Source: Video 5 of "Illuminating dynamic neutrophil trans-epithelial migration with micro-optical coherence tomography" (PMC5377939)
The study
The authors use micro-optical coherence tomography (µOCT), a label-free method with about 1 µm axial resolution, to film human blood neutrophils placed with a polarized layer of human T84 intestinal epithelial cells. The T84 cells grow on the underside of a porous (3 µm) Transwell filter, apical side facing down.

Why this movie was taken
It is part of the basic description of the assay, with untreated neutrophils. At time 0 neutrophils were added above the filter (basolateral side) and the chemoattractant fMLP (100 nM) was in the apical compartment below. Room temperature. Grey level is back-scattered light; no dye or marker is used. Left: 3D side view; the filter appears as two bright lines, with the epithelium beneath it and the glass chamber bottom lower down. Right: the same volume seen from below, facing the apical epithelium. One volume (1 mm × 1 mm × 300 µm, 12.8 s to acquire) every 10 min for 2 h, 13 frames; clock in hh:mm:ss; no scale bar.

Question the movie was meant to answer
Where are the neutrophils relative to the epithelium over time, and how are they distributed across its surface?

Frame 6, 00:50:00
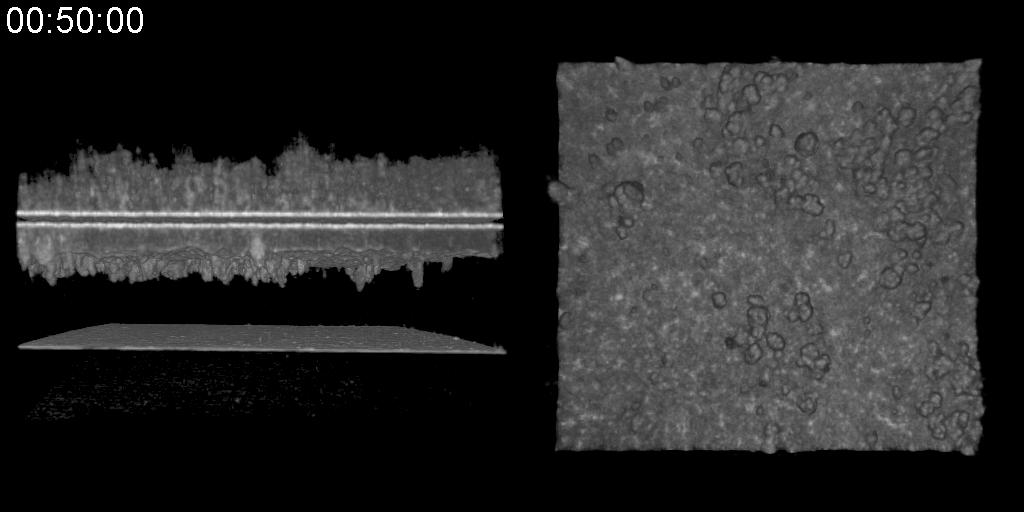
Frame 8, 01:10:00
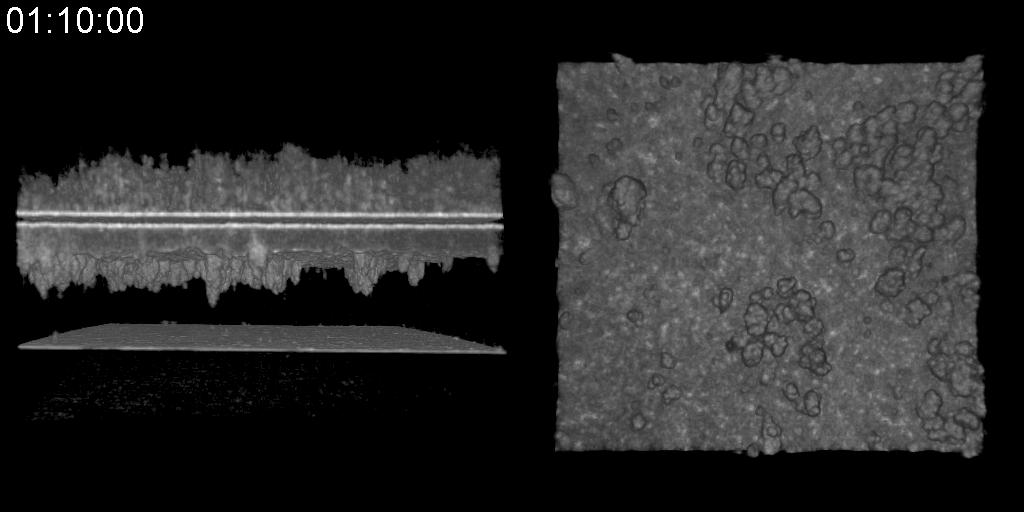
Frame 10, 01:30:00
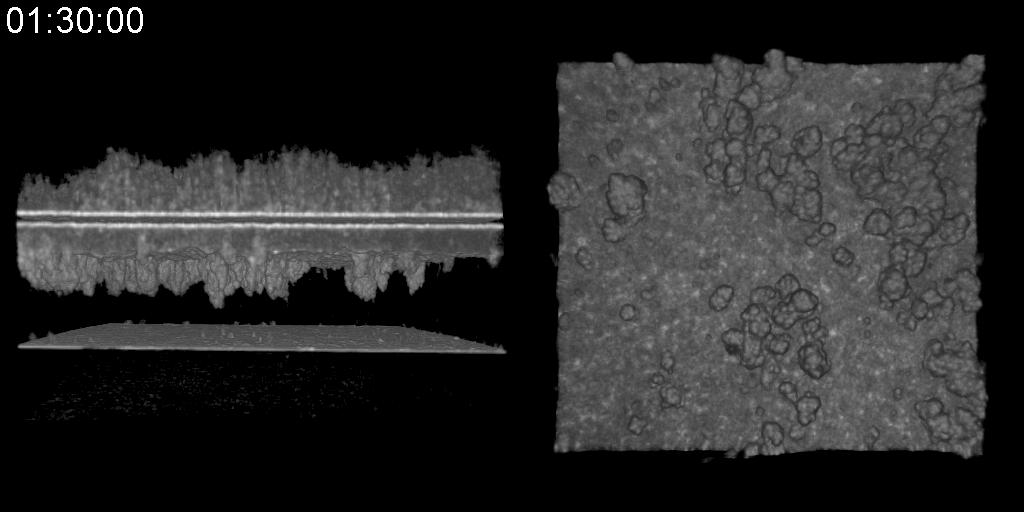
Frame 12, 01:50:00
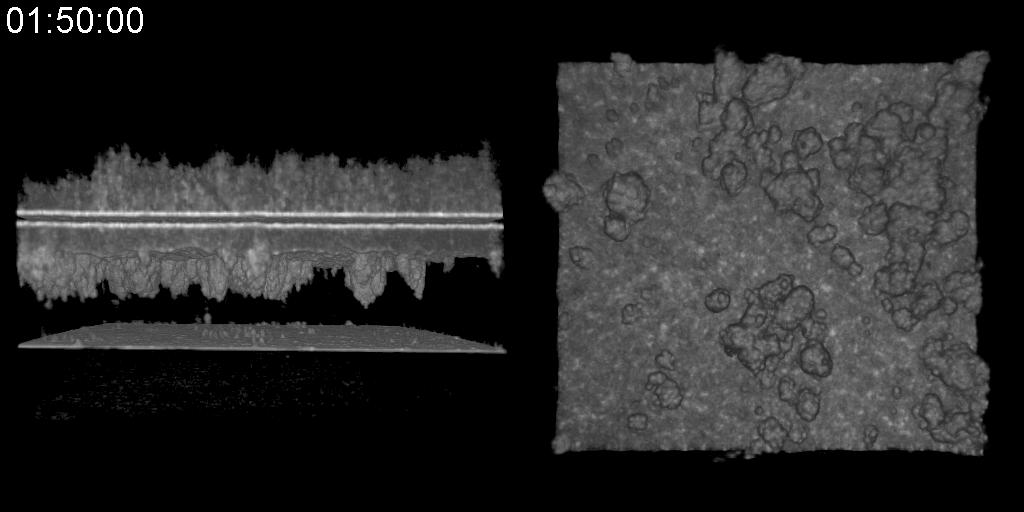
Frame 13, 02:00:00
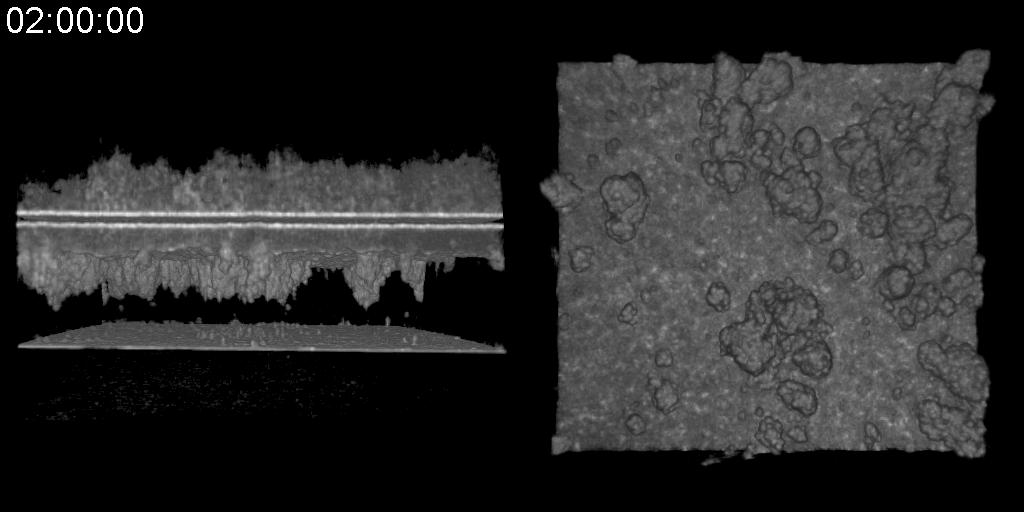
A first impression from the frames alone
Emerged neutrophil clusters coarsen like cohesive droplets instead of spreading over the epithelium. Seen: from about 60 min, many small clumps become fewer, broader, rounded masses while the epithelium beside them stays flat and bare. One touching pair, in the isolated cluster, keeps its boundary between 110 and 120 min, so fusion is not automatic. Established: neutrophils can swarm and aggregate through integrins and LTB4. Inference: once outside, cell-to-cell adhesion outweighs adhesion to the T84 apical surface, so clusters behave like a poorly wetting active liquid. Uniform apical fMLP would also give emerged cells no direction in which to disperse. Coarsening laws have rarely been applied to neutrophils after they cross an epithelium. Continued supply through neighbouring gateways could also close the gaps without any active fusion.

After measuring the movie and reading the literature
Growing neutrophil clumps sometimes join below epithelium
After crossing a gut epithelium, clumps of neutrophils grow and, in two of four touching pairs followed, join into one mass while cells keep arriving; droplet-like rounding was tested and not shown.

After crossing the T84 layer, neutrophils hang from its apical side in clumps. The first reader saw these coarsen like cohesive droplets. The test that a droplet most needs, rounding up without new material, came out against it.

That test was possible for one merger, in Video 4, a cross-section free of render occlusion. Two clumps joined by about 95-98 min. Circularity rose only while the section area was growing (0.31 to 0.49, area 1923 to 2372 px). When area then stayed level, circularity fell to 0.41, and the second threshold agrees. The mass did narrow by 22%, but a clump that did not merge narrowed by 20% while gaining area, and signal-weighted width was flat from 102 to 126 min. This is one plane, so three-dimensional rounding is not excluded.

Joining itself is real but not general. Of four touching pairs that I could follow, two joined: one of two in Video 5 and one of two in Video 4, where the other pair touched briefly and parted. They were chosen for readability, so this is no rate. 

Across the Video 5 field, lobe counts rise to 80-90 min and then level off, though the segmentation splits rough surfaces; area-weighted lobe size rises about 1.3-1.4-fold. Apical depth grows to the end, so supply continues throughout. Footprint slows, 32% to 44% from 60 to 120 min, and bare epithelium keeps its own speckle pattern. The bare ground fits poor spreading, but equally fits exit at local sites.

The simplest account is growth at fixed exits until some neighbours meet and join, about 75% likely. Perspective occlusion probably adds apparent fusion in crowded places. Whether adhesion between cells exceeds adhesion to T84, whether cells exchange between masses, and whether LTB4 takes part are untested. Anti-CD18 clumps stay cohesive, which does not support a simple beta2-integrin glue, though the block was partial. IgG1 clumps shed rather than coarsen.

The source paper reports discrete clusters whose cells stay adhered and in motion and plots cell numbers, not merging; its Methods describe no cluster analysis. Its buffer control shows no apical clumps. The nearest paper that I opened, on airway cells, describes tight apical aggregates whose size depends on the stimulus. What remains as new is small: some neighbouring aggregates join.

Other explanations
(a) Cohesive droplet coarsening with active rounding: about 10%. For: 2 of 4 touching pairs join; bare ground persists. Against: tests 1 and 2 above; lobe counts do not fall; supply continues.
(b) Render occlusion as the whole story in Video 5: about 10%, and it probably inflates apparent fusion in the crowded groups. For: perspective surface view, clumps deepen. Against: joining seen in Video 4's cross-section.
(c) Chemotactic regrouping (cells leave small clumps for larger, e.g. LTB4 swarming): about 5% as the main account; could also drive the Video 4 transfer. No tracer or inhibitor; untested.
(d) Gravity or out-of-plane motion: may explain width changes in Video 4 (depth 31 to 34 px); cannot be separated.
(e) Uniform fMLP gives emerged cells no direction: not testable here.
Beta2-integrin glue: anti-CD18 clumps stay cohesive and attached, which does not support it; the dose used blocks migration only partly.

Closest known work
NEAREST OPENED: PMC5557980 (opened, passages): same µOCT assay on airway cells. Same: neutrophils emerge as aggregates and form tightly associated masses on the apical surface; smaller and readily shedding with fMLP, larger and more cohesive with P. aeruginosa. Differs: no joining of neighbouring masses in the passages read. What is left as new is only that some neighbouring masses join.
PMC5377939 (source, opened): clusters stay adhered and moving; no merging.
PMC8298094 (opened, passages): zebrafish swarms grow by recruitment to a pioneer cell; no swarm merging passage found.
PMC10777075 (opened, passages): neutrophil swarms on a chip; no cluster fusion passage found.
PMC9038224 (opened, passages): swarming review; no merging passage found.
Not opened, search openings only: PMC7387529 (spheroid fusion as liquid-drop coalescence), PMC2912296 and PMC3563668 (cell aggregates as liquids; all), PMC4965216 (CD13 and neutrophil aggregation). Other or non-leukocyte cells except the last.
Chtanova 2008 (Immunity): recalled as possibly describing swarm merging or competition in lymph nodes; met only as a citation, so a lead, not a test.

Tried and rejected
My own earlier reading that the Video 4 merger rounds at constant material: dropped, since circularity does not rise once area is steady and a non-merging clump narrows as much. Speckle coverage on Video 7: rejected, IgG reads 46% at 20 min and rises to 84% although clumps leave. Watershed counts as proof of fewer clumps: rejected. Tracing of the x 813,y 360 clump: contour jumps between structures. Anti-CD18 far-edge pair in Video 7, seemingly joined at 120 min: cut off by the render edge. Component counts in Video 4: rise, not fall (1.08 to 1.83, then 1.50 at threshold 30), as shed cells and fragments count too. Drift of the x 960-1015 mass in Video 4: could be a second mass entering the plane.

